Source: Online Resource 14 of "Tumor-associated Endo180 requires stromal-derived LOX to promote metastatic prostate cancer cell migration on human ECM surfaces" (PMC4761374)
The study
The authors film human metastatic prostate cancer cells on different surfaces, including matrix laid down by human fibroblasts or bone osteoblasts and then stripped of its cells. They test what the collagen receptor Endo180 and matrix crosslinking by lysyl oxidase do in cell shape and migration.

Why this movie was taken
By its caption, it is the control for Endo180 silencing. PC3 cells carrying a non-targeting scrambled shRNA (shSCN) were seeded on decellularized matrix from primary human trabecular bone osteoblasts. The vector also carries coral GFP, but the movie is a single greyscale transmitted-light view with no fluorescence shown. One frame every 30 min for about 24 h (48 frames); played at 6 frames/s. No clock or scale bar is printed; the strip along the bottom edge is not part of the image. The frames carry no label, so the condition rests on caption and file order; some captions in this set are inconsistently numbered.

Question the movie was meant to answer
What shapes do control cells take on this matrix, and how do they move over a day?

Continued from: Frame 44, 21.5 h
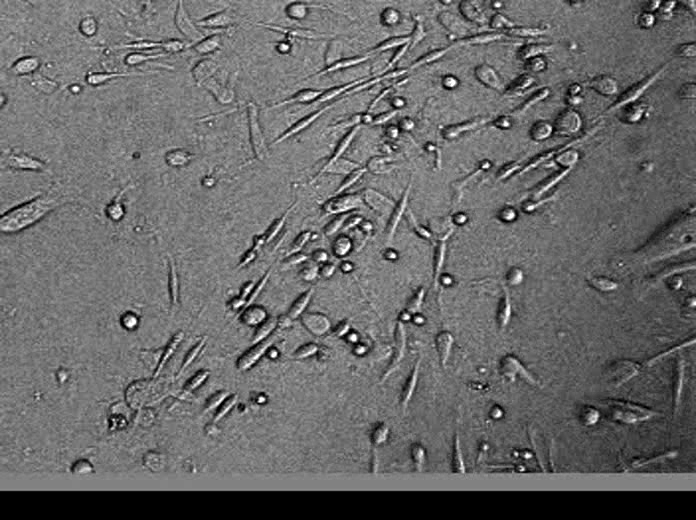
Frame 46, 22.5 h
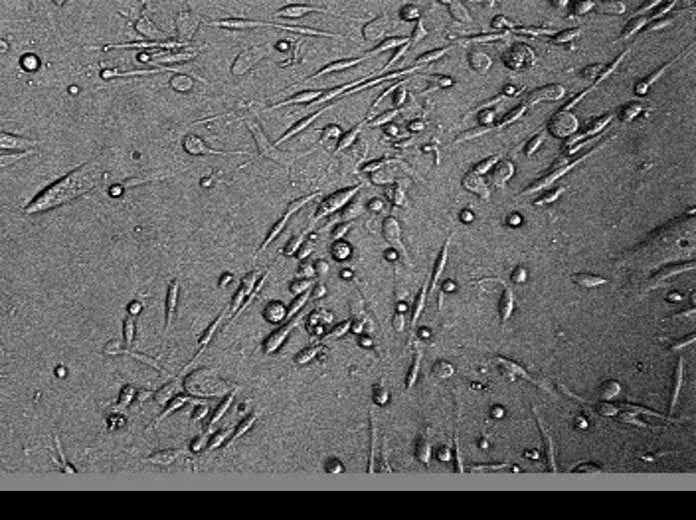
The mitotic rounding cycle again ends in re-spreading close to the local axis. At lower left, the spindle that rounded up in place was in mitosis rather than simply released: it is two-lobed by 22 h, and by 22.5 h two bodies lie nearly end to end along its former vertical direction, the lower already elongated. In the central group, the short pairs give way to thin spindles lining up along the old axis, one trailing a long process down it. Retraction-fibre memory or matrix fibres could both do this.

Protrusion remains reversible: the vertical cell at left grows a long upward process by 22 h and loses it by 22.5 h with little net travel, so its tip probably never gripped firmly. The giant cell glides back into the field, confirming its reversal.

The flat cell at lower left keeps crossing aligned spindles. In the central group, another flat cell rounds by 22 h and is a lumpy cluster by 22.5 h, blebbing or dying.

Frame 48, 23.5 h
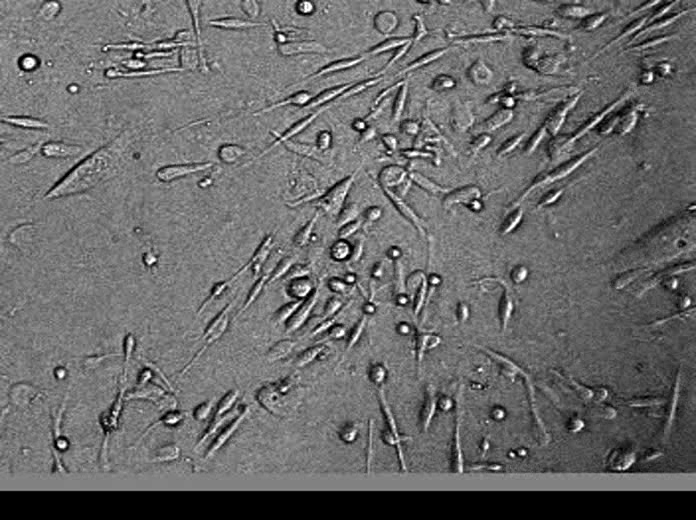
After a day the cells are still dividing, re-spreading and migrating, with spindle and flat modes side by side. At left, a club-shaped cell hauls its body rightward along the thin process it had laid out, moving fastest after 23 h. This again fits actomyosin pulling toward a gripped tip. The vertical spindle right of the central group instead loses its upper end and slides downward.

The lower-left flat cell glides rightward and clears the aligned spindles by 23.5 h, leaving their axis unchanged. Near the top left, a vertical cell comes to lie across horizontal neighbours by 23 h, so direction remains a local bias.

The large disc at upper right is probably mitotic: it becomes lumpy by 23 h, with spindles along the diagonal at its site by 23.5 h. The lumpy central cluster I thought might be dying is gone by 23 h, with smooth cells lying along the local axis in its place, so it was more likely transient blebbing, perhaps during division.

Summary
PC3 cells move here by gripping osteoblast-made matrix, stretching between adhesions and contracting, probably through actomyosin. At 0 h, round cells, spindles and a few flat cells share the field, already locally aligned. Through 8 h, cells cycle between these states. Spindles travel when one end holds and the other releases (8.5–10 h). When both ends let go, the cell recoils almost in place (10.5–11 h). Extension and release can each take half an hour or several hours. Flat cells glide across spindles without adopting their axis (7–8 h, 21–23.5 h). Divisions recur from 1.5 h onward, and daughters often re-spread along the local axis within an hour or so. One granular cell at lower left shortens at 13 h, never stretches again and becomes a dark, immobile clump from 19 h, a probable death. By 19 h, aligned spindles form a loose band from upper right to lower left, still evident at 23.5 h in a visibly fuller field. Members keep leaving, rounding and rejoining, so a shared path, possibly fibres, explains the band better than stable junctions.

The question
The movie answers this clearly for shape and partly for movement. Control cells are mainly spindles and rounded cells, with a flat minority, and individual cells switch between these shapes (0, 8, 13.5, 19 and 23.5 h). Spindles move back and forth along local axes in bouts of extension, hauling and recoil (5.5–6.5, 8.5–10 and 10.5–11 h). Flat cells glide more steadily and turn more freely (18–20 h). Nearby spindles are more parallel here (mean alignment 0.47, where 0 is random and 1 parallel) than PC3 on plastic (0.23). Yet unmodified PC3 on osteoblast matrix reach only 0.17, so this field, not the matrix type in general, shows the strong alignment; each value comes from one movie. I measured no speeds or persistence, half-hour gaps make some identities uncertain, and fibres are barely resolved, so fibre guidance remains an inference. The condition itself rests on the caption, and this film alone cannot show what Endo180 contributes.

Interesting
1. Division appears to preserve the local axis: the horizontal upper-left spindle rounds and leaves daughters along its axis (17.5–18.5 h), two central spindles give end-to-end pairs (20.5–21.5 h), and another does so at lower left (22–22.5 h). Retraction fibres or matrix could carry this memory. Confidence is moderate, from few cases. Test: measure division angles with labelled chromosomes and collagen, on aligned and isotropic matrix.

2. Flat cells ignore an axis that spindles follow (7–8, 21–23.5 h). Broad lamellae may average over many fibres, making guidance depend on cell state. The behaviour is fairly certain, the mechanism speculative. Test: track cells through shape switches over imaged fibres, shifting the balance with Rac or ROCK inhibitors.

3. Giant cells contract, migrate and, in one probable case, reverse direction (2–23.5 h). Similarly outsized cells occur among PC3 on plastic, which favours giant, perhaps polyploid, PC3 over osteoblasts surviving decellularization, though survivors would matter because they remodel matrix. Viability is certain, identity likely but unproven. Test: check coral GFP, DNA content and osteoblast markers, and film unseeded matrix.

